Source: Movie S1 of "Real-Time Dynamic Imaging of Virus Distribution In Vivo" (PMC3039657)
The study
The authors label adenovirus 5 particles with the near-infrared dye IR800, inject them into the bloodstream of living, anaesthetised hairless mice (female SKH1, 6-8 weeks old), and image the whole animal to follow where the particles go.

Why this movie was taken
It is the dye-only control, with no virus. One mouse received 200 µl of IR800 in Tris buffer (200 picomoles, matched in fluorescence to the heavily labelled virus) through a jugular vein catheter whose tip lies in the right atrium, while already in the imaging box. Single greyscale panel, whole mouse, head at the top; brighter means more near-infrared signal. The dark spot in the neck is from the catheter; the thin looped tubing at lower left is presumably the injection line. Mouse chow can autofluoresce in the digestive tract. Exposures were 250 ms, taken every 500 ms for 30 min, but this file has only 31 frames, so its frame interval is unsure. No clock or scale bar is visible.

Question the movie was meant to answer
How does free dye distribute in the mouse over time after intravenous injection?

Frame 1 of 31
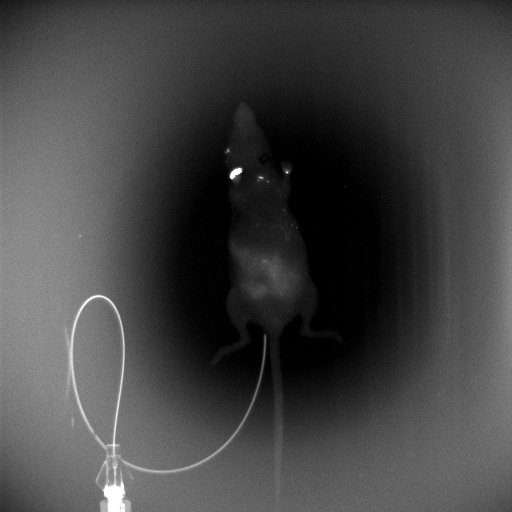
The system is a mouse's circulation and its clearing organs, about to be tested with a small soluble dye. The catheter opens in the right atrium, so injected IR800 should pass through the right ventricle and lungs to the left heart, then reach the whole body within seconds. From there a small molecule can do what a virus of roughly 90 nm cannot: leak through capillary walls into tissue fluid and pass the glomerular filter into urine. Liver cells may also take some up and excrete it in bile. Adenovirus, by contrast, is known from other work to be captured largely by the liver, notably its Kupffer cells, so this control shows which signals free dye alone could produce.

The animal appears to be still at baseline. The chest, head and limbs are nearly dark, with no lit heart, lungs, vessels or bladder. The patchy glow confined to the abdomen follows the gut and is probably chow autofluorescence. The intense spot at one forepaw and the specks on the skin and other paw are too local for blood-borne dye, and are probably surface contamination or fluorescent debris. The bright hub and line suggest dye waiting outside the body, though plastic can also glow.

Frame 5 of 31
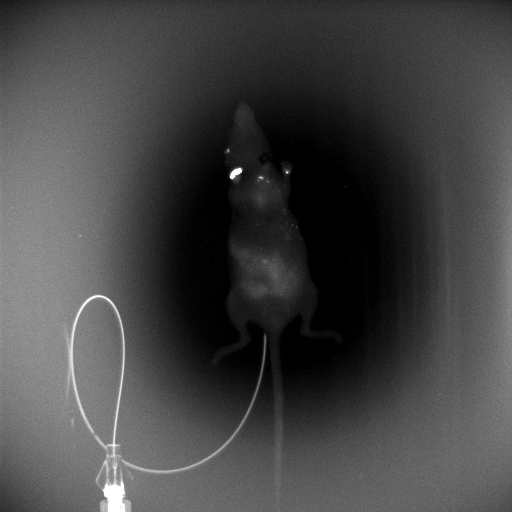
The dye has begun to enter the circulation, and the first tissue to light is the chest, as expected for a catheter opening in the right atrium. The mouse stays at baseline through frame 4. In frame 5 a soft glow appears between the forelimbs, strongest near the midline and fading toward the sides of the upper chest. The midline part is probably blood in the right heart and great vessels, and the fainter spread may be dye being pumped into the lung capillaries, though scattering in tissue blurs the two together.

The head, hind limbs and tail have not clearly brightened, and the abdominal glow keeps its earlier pattern, so most of the dye has probably not yet passed through the left heart into the systemic arteries. Leakage at the catheter could also give a local chest signal, but it should linger there, whereas a circulating bolus should soon reach the whole body.

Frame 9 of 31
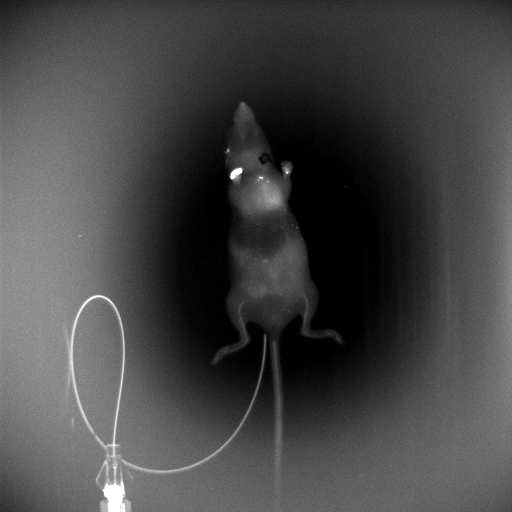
The dye has passed through the lungs and the left heart is now pumping it into the systemic arteries. The chest brightens strongly through frame 9, most on one side of the midline, which fits the left-lying heart if the mouse is supine. Thin lines appear along the inner thighs, faint in frame 7 and clear by frame 8. They are probably the femoral and saphenous vessels, arteries first. Paws, snout and tail brighten as dye reaches their capillary beds.

Two sites outside the chest gain most with this first arterial wave, both from frame 7: the flank just behind the liver on the heart's side, and the ventral neck. The flank's early start points to a richly perfused organ with a direct arterial supply, such as kidney or spleen. The neck lights with this systemic wave rather than with the first chest signal in frame 5. That and the whole-body arrival make a catheter leak unlikely as the main source.

The band below the chest, where the liver lies, stays comparatively dark. The liver gets most of its blood through the portal vein, after the gut, so its dye should arrive late, and its dense, blood-rich tissue may also absorb the light.

In another mouse, a related dye given by tail vein reached heart and lungs at 1.2 s and kidney at 4.5 s (PMC2778127), so these frames are probably about one to two seconds apart.

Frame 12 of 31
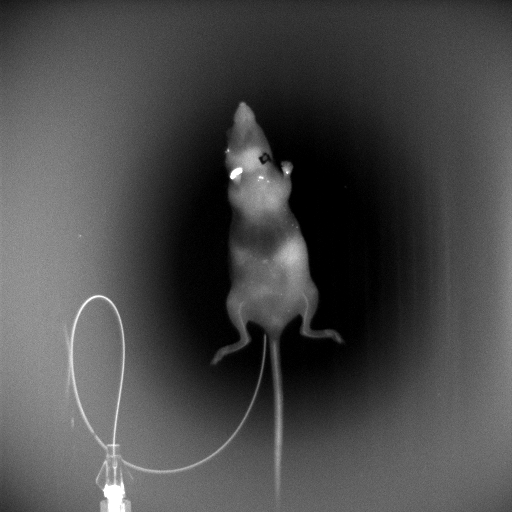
The dye is changing from a compact first-pass bolus into a mixed pool feeding every organ, and the best-perfused tissues are pulling ahead. The focus over the heart stops brightening at about frames 10-11 and has hardly dimmed by frame 12. The chest looks more even mainly because its opposite side is catching up, probably as recirculating blood fills lung and chest wall. The thighs, paws and tail keep brightening.

The flank just behind the liver and the ventral neck, which lit with the first arterial wave, now rise fastest, each about doubling between frames 9 and 12. The flank becomes the brightest part of the abdomen. It could be the left kidney, which receives a large share of cardiac output: in other mice IRDye 800CW carboxylate is filtered rapidly and shows first in the renal cortex (PMC3266258). From the belly side, though, the kidney lies deep, so spleen or stomach wall remain good alternatives; unchanging chow autofluorescence cannot explain the rise. A fainter patch stands out on the opposite flank, but it overlies a glow present before injection, so only part of it is new dye. The ventral neck signal perhaps comes from the salivary glands, whose capillaries are dense and leaky.

The liver is brightening but stays comparatively dark, and no distinct bladder signal has appeared, so excretion into urine is not yet shown.

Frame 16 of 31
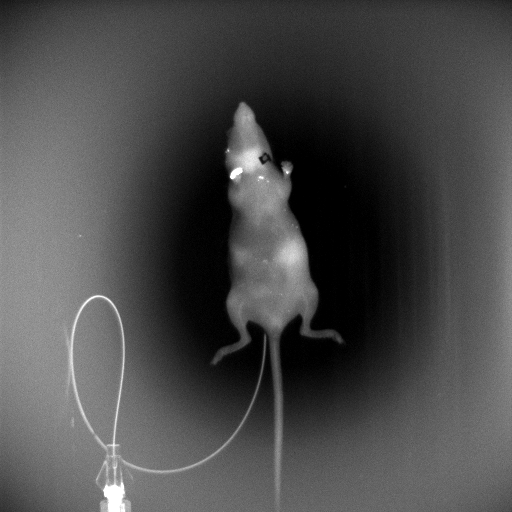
The liver is now filling with dye, several frames after the arterially fed tissues. The dark band behind the chest lightens steadily from frame 13 and by frame 16 nearly matches the abdomen behind it. This supports delayed delivery through the portal vein, and makes light absorption alone a poor explanation for the earlier darkness. The liver has only caught up with its surroundings, so the signal could be dye in sinusoidal blood and the fluid around hepatocytes; selective uptake is not shown.

The left flank focus stops rising and stays bright and compact. The patch on the opposite flank gains no clear contrast and partly overlies a glow present before injection, so it is weak evidence for a pair of kidneys.

The chest dims slightly, the paws dip after their first-pass peak and the thigh vessels lose contrast against brighter muscle and skin, as expected if dye is mixing through blood and leaking into tissue fluid. The head and ventral neck keep brightening, which for the neck fits leaky gland capillaries.

A small focus also emerges at the perineum, just in front of the tail base. It lies too far back for a bladder under the belly wall, so it is probably dye in the thin, well-perfused skin and glands around the genital and anal openings, though urine at the urethral opening cannot be excluded. The bladder itself shows no distinct signal.

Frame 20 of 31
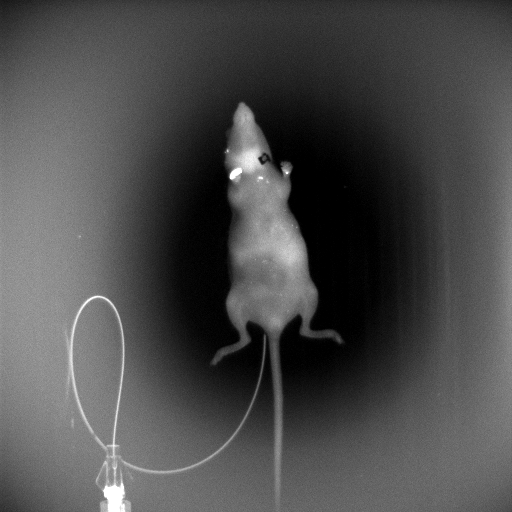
The liver is now gaining dye faster than its surroundings, which points to retention rather than just late filling. The band behind the chest matches the chest by about frames 18-19, then becomes clearly brighter than the lower abdomen by frame 20, with a distinct rear margin. Blood equilibration alone would not easily explain this overshoot. Hepatocytes probably take up dye through organic-anion transporters, as they do with related dyes such as indocyanine green; in pigs, IRDye 800CW is cleared partly by liver into bile as well as by kidney (PMC6394806). Dye trapped in the fluid around hepatocytes could contribute. Virus is not required for a liver signal.

The left flank focus blends into this band mainly because the liver brightens beside it; the flank itself dims only by a few percent and still holds most of its dye. A bolus simply washing out should leave a larger drop, so its tissue probably retains dye, as a filtering kidney would for a while, or as leaky spleen or stomach tissue might. Without a distinct bladder signal, passage into urine remains unproven. The opposite flank patch merges with the liver's rear edge.

The ventral neck levels off at a high signal, consistent with dye held in gland tissue.

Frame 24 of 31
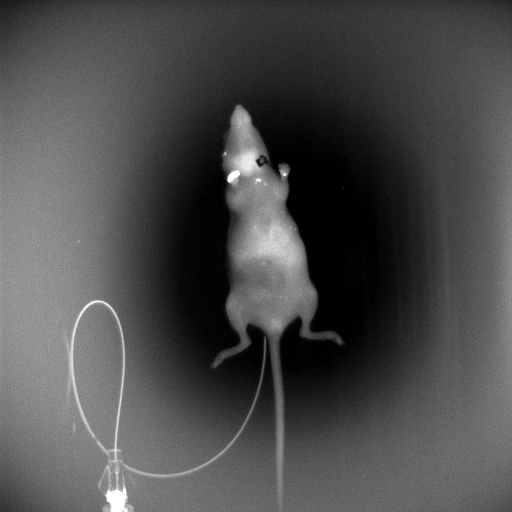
The liver keeps accumulating dye and is now the dominant organ of the trunk. Between frames 20 and 24 the band behind the chest brightens gradually and spreads more evenly across the midline, while the lower abdomen does not rise with it, so the liver's rear margin sharpens. Continued gain without a matching rise elsewhere strengthens the case for retention, probably hepatocyte uptake from sinusoidal blood, though whole-body imaging cannot separate hepatocytes from Kupffer cells or from dye outside the cells.

The earlier left flank focus no longer stands apart. Its remaining glow is continuous with the band, so the left liver lobes may now contribute much of it, and kidney cannot be distinguished there. No bright gut loop or distinct bladder has appeared, so neither bile nor urine export is shown.

The ventral neck remains bright, fitting persistent gland-tissue dye. The short interval I inferred from the first pass may not apply to these later frames, so an uptake rate cannot be derived.

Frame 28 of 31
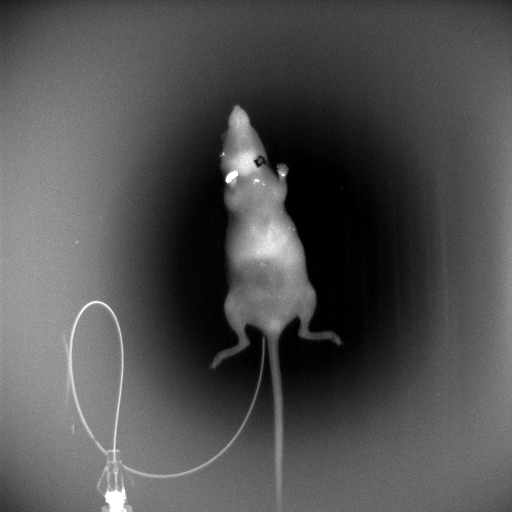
The liver continues to retain dye, but the change is now slow and mostly one of contrast. From frame 24 to 28 the band behind the chest brightens slightly, most clearly near the midline and on the heart's side. Its front edge also stands out better against the chest, while the rear margin stays sharp. With both borders resolved, the signal fits the liver's outline under the rib cage better than a blurred, deep kidney source.

The chest, limbs and tail show no comparable rise. This suggests that blood and tissue fluid have stopped gaining dye while the liver still draws some from them, probably into hepatocytes, though clearance from plasma cannot be measured here. A central patch of abdomen just behind the liver remains relatively dark, so the gut there shows no sign of dye-rich bile, and no distinct bladder has emerged.

The ventral neck stays bright without clear change, as expected if gland tissue holds dye longer than a passing blood bolus would.

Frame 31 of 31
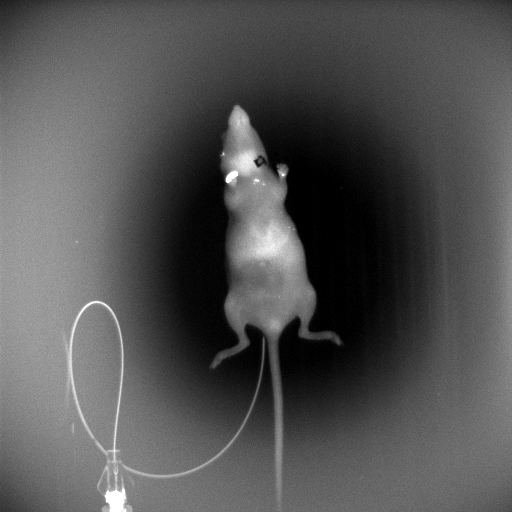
The mouse has reached a near-steady distribution of dye on the timescale of these last frames. From frame 28 to 31 the liver remains the brightest large organ of the trunk, with any further gain too small to separate from frame-to-frame variation. The ventral neck, limbs and tail also hold their signal. Delivery and removal are probably close to balance in most tissues, with hepatocytes still holding dye, but a plateau does not show that uptake has stopped.

The abdomen behind the liver stays darker, with no distinct bladder or newly lit gut loop, so the movie ends without showing export in urine or bile. The small perineal focus is still bright; dye held in skin or glands is likelier than urine there, but this view cannot decide.

Free dye therefore spreads body-wide through the blood, leaving a broad tissue glow and a liver signal that builds late. The paper's mouse given heavily labelled virus also develops a bright liver, but its neck, chest and limbs dim as the liver brightens, whereas here they keep their dye. Liver brightness alone would not prove capture of particles; liver gain with loss from the rest of the body is the more telling pattern, because small dye probably leaks into tissue fluid and stays there while particles remain in blood until the liver removes them.

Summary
The mouse's circulation delivers IR800 to every organ, most tissues hold on to it, and the liver then gains more. At baseline (frames 1-4) the abdomen shows only a patchy glow, probably chow autofluorescence. Dye reaches the chest in frame 5, and frame 6 shows a focus over the probable heart. By frames 7-9 the left heart has pumped dye into the thigh vessels, paws, snout and tail, and most strongly into the left flank and ventral neck, while the liver region stays dark. From frames 10 to 16 the bolus mixes into recirculating blood: the chest evens out, the thigh vessels lose contrast as dye probably leaks into tissue, the neck and left flank become the brightest sites, and a small perineal focus emerges. The liver catches up with the abdomen at about frame 16 and the chest at frames 18-19, consistent with late portal delivery, and exceeds the lower abdomen clearly by frame 20. It gains further to frame 24, then slowly to a near-plateau by frames 28-31. Hepatocyte uptake probably drives this retention. Times are in frames because the interval is uncertain, so rates cannot be given.

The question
Partly answered. Free dye spreads through the whole body within a few frames of entering the chest (frames 5-9), then fills tissues broadly (frames 12-16). Only later does it become relatively concentrated in the liver (frames 20-31), with a persistent, even brighter signal in the ventral neck. Head, limbs and tail keep their glow to the end. In the paper's mouse given heavily labelled virus, the neck, chest and limbs instead dim while the liver brightens, so the lasting body-wide glow is what sets free dye apart; a bright liver is common to both. The order of events is clear. The timescale, the share in blood, tissue fluid or cells, and the route of elimination are not: no distinct bladder or newly lit gut loop appears, although in other work IRDye 800CW is cleared by kidney and partly by liver (PMC3266258, PMC6394806). This is one mouse per condition, and surface imaging under-represents deep organs, so brightness does not measure dose per organ.

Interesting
1. The liver reverses from among the darkest parts of the trunk (frame 9) to its brightest large organ (frames 24-31). This could mean portal delay followed by transporter uptake. I am confident of the reversal, moderately of the cause. Transporter inhibitors and liver sections would test it.

2. The left flank lights with the first arterial wave (frame 7), peaks at about frames 13-16 and then loses only about a tenth of its signal; it seems to vanish because the liver brightens beside it. The flank of the labelled-virus mouse also lights early but then loses more than half of its added signal. Holding on to the dye could mean kidney filtering it, or leakage into spleen or stomach tissue. I am confident of the change but unsure of the organ. Imaging from the back, organ removal at matched times and urine fluorescence would separate these.

3. The ventral neck starts to rise with the systemic arteries (frame 7), not with the injection, and stays brighter than the liver to the end. In the labelled-virus mouse the neck also lights on the first pass but then fades. Thin overlying tissue alone would not predict that difference, and leakage along the catheter fits the timing poorly, so salivary glands with leaky capillaries may hold small dye. I am fairly sure it is real retention and unsure of the tissue. Tail-vein injection and dissected glands, with a vascular-only tracer for comparison, would test it.

